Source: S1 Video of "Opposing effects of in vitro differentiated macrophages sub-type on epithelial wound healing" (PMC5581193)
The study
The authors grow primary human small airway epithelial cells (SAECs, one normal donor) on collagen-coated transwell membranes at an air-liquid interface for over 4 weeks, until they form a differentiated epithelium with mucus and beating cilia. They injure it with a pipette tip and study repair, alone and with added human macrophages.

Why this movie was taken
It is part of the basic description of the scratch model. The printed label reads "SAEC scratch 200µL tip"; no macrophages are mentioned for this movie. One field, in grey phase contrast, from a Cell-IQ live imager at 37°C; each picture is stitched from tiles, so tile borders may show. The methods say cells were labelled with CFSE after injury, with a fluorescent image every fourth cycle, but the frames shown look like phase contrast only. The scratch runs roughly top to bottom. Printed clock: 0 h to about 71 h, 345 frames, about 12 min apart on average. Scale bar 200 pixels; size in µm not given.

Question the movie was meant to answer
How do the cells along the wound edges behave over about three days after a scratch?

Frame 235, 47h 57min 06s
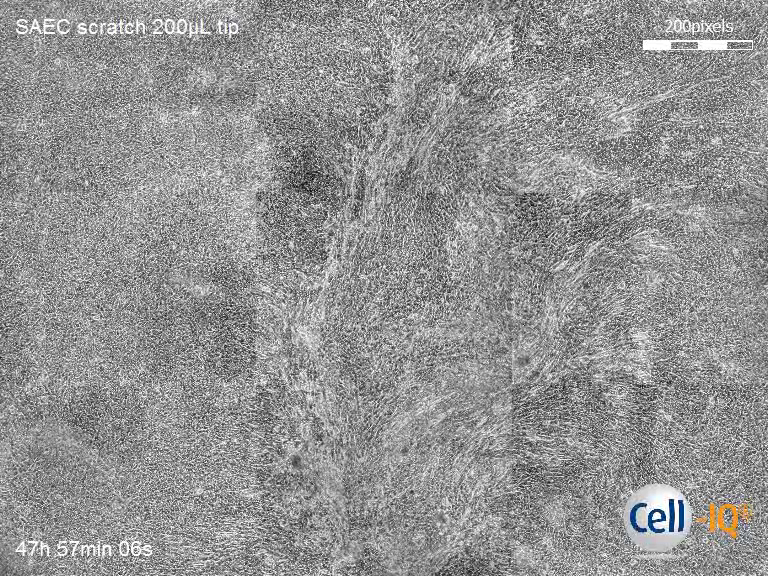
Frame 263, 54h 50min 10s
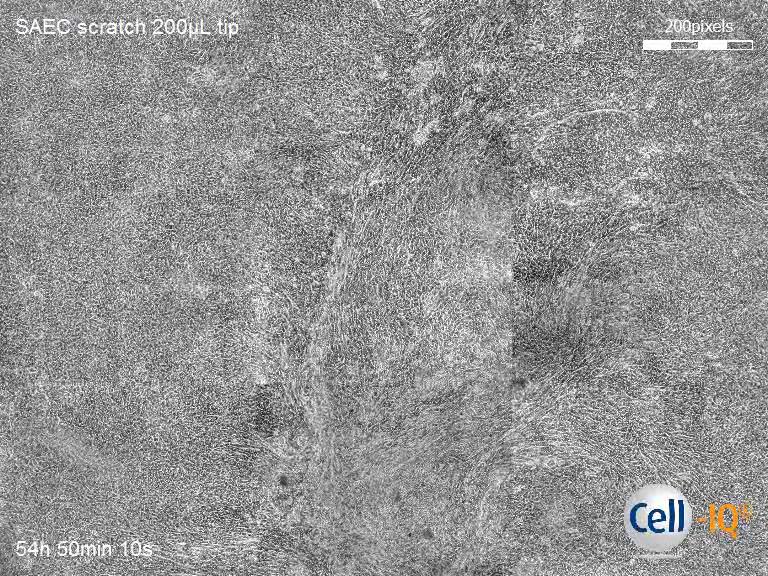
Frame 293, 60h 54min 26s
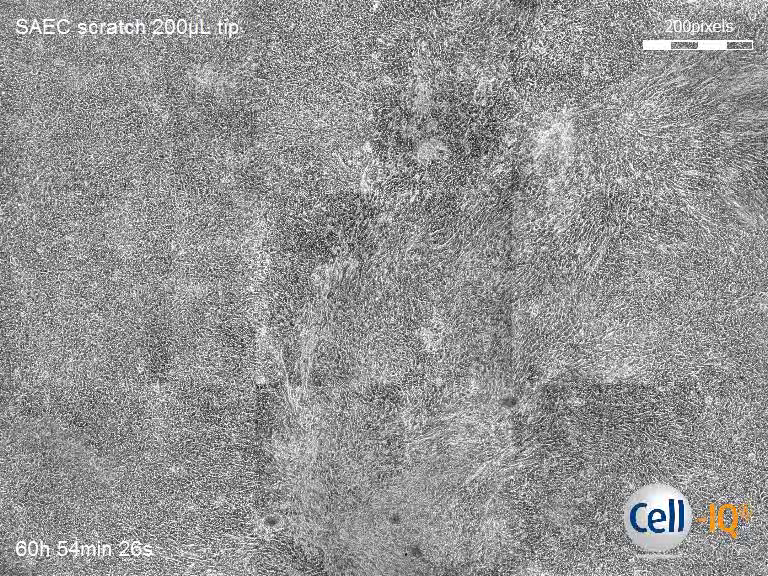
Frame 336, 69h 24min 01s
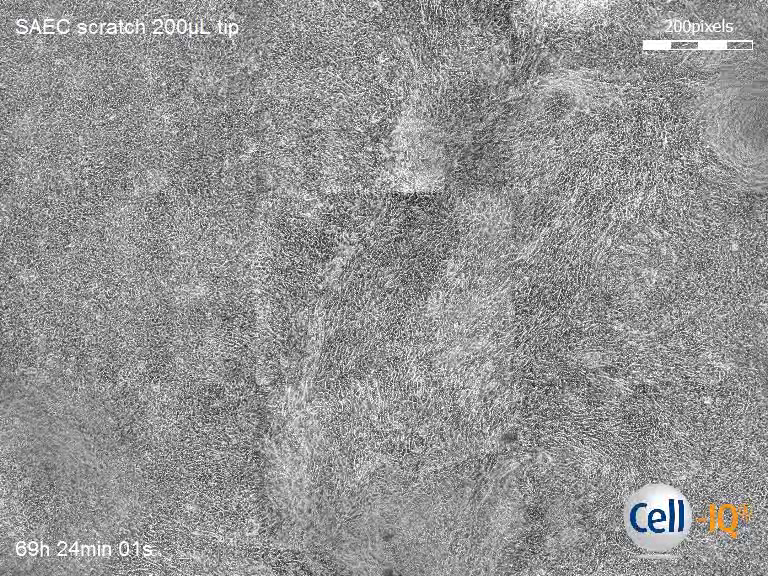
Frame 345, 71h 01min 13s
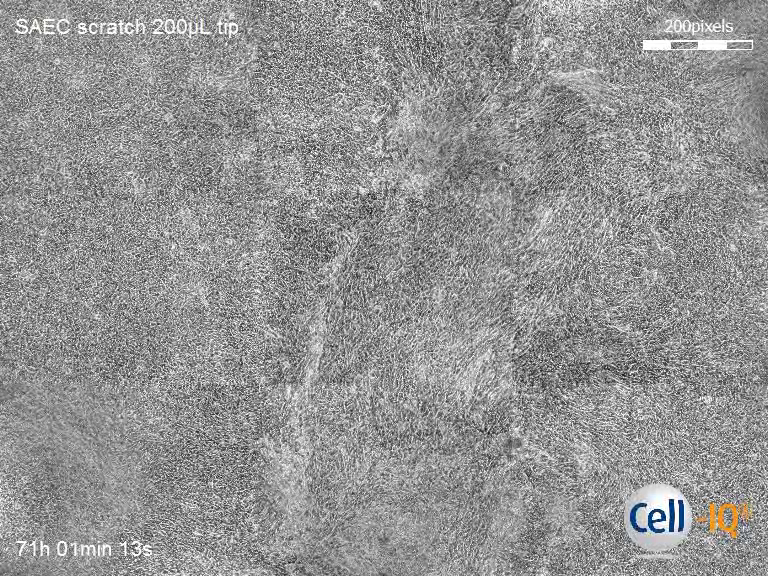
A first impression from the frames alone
The closed epithelium streams along the healed wound for about 20 h, then reverses direction. Seen: no bare floor is traceable after about 40 h, yet the right sheet streams down the old wound until about 58 to 60 h. Much of it then streams up at nearly the same speed until the last frame, while the deep left sheet stays still, so this is not shared drift. Established: confluent epithelia are usually expected to slow as contacts and density rise after closure. Inference: the top-down zipper steered cells toward the last free space and their polarity outlived closure. The reversal could be elastic-like recoil of compacted tissue downstream, a slow tissue-scale oscillation, or a large swirl drifting through the field. If typical, visible closure would not mark the end of the repair response.

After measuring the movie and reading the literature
Healed airway sheet streams, then partly reverses
In one scratched human airway cell sheet, cells kept streaming along the wound after it had closed, and 10 to 25 hours later about half of the measured stream turned round, starting on the side where a temporary thin or open patch seems to have appeared.

A scratched human airway epithelium closes by a zipper that runs from the top of the field downwards. Does the sheet really keep streaming after closure and then turn round?

What cannot be shown comes first. This is one well. The only other movie does not repeat it (0 of 1; different tip, damaged collagen, late blur), and no measurement here tests cause.

The motion is real. Kymographs show streaks going down, flattening and rising in the right sheet and none in the left. The upper core moves down at about 7-8 px/h from 27 to 60 h, stops near 63 h and moves up at about 7 px/h to the end. The left sheet drifts vertically by no more than about 0.1 px/h, and a membrane-fixed pattern stays put where cells move. The reversal is partial: 147 of 296 downward windows turned by the end, the bottom strip only slowed, and tracked tissue regained part of its path. The stream is also older than first described: it begins with the zipper at 25-33 h.

The turn is staggered, from 53-54 h on the right to 64 h in the middle. Recoil from compacted tissue downstream should turn there first, so it is unlikely. Upstream, the supply from the upper right fades from about 45 h and a rimmed, pore-textured patch appears. Its texture resembles bare floor in 33 patch-zone windows at 53-56 h, against 0 at 41-44 h and 2 at 60-62 h. Tissue then converges strongly on it at 59-62 h.

Several results weaken this. The membrane-locked signal that marks the patch is as high in still tissue beside the old seam, so it is not proof of bare floor. The floor-like texture extends beyond the oval patch. Stretching before the patch is not shown. Origins lower on the right fit the reversal times better, and upward flow outlasts the patch. A real opening or strong thinning is therefore more likely than not (60%), but that it triggered the reversal is only 35-40%. A drifting swirl is almost as good an account; late culture stress may contribute.

The source paper says movement continues after closure, but its text and Figs 1-3 show no stream, reversal or reopening. Holes opened by collective flow are described in a model paper, and streaming without an edge in keratinocytes. What is left as new is the measured, partial reversal after closure in one airway sheet, beside a transient patch. Labelled replicate wells with TEER beyond 48 h would test it.

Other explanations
(a) Drifting tissue-scale swirl with no special trigger, 35%. For: the seam side and right side turn before the middle, the topmost tissue keeps moving down while tissue below moves up, a concentric structure appears at the right edge after about 62 h, and a lower-right origin fits timing better. Against: does not itself explain the rimmed patch.
(b) Late culture stress making the sheet lift or contract, 15%. For: three days without medium exchange, humidity only from PBS in spare wells. Not testable here.
(c) Elastic recoil of tissue compacted downstream, 7%. For: partial return at similar speed. Against: turns last or never downstream, speed does not decay.
(d) Slow intrinsic oscillation, 5%. For: small back-and-forth in S2. Against: one half-cycle only, out of phase across the sheet.
(e) Stage, stitching or shared drift, under 3%.

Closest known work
PMC5581193 (source; opened): same movie; reports movement after closure. Left as new: the measured stream, its staggered partial reversal, and the patch.
PMC13469578 (nearest for the patch; passages opened): simulation in which collective flow and local stretching open holes in a confluent sheet, some of which close; it cites MDCK experiments on soft substrates. Differs: model, defect-pair mechanism, no healed wound, no stream reversal in the passages read.
PMC6131553 (passages opened): unwounded confluent keratinocyte sheets migrate coherently over millimetres after serum. Differs: no flow reversal in the passages read.
PMC13404738 (passages opened): millimetre gap closure with extension-contraction; traction persists after closure without direction in one condition. Differs: circular gap.
PMC13571252 (passages opened): undulating motion in confluent oral mucosa sheets; no wound, no mapped reversal.
Not opened, seen in search only: PMC11525174 (rupture of stretched monolayers), PMC4109844 (waves of directionality).

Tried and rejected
Plain cross-correlation PIV locked to zero on the fixed membrane pattern; replaced by an antisymmetrised correlation. One script failed on syntax. Membrane-locked signal as proof of bare floor: rejected, because still tissue beside the seam scores as high; my first report had compared it only with the left-sheet percentiles. A plane-wave reversal front fits poorly (R² 0.14) and retracing of the inflow path is only partial, 50% of windows near-antiparallel. The antisymmetrised left-sheet values are noise and were not used for drift. Eight searches found no match for the reversal, but they cover titles and abstracts only.

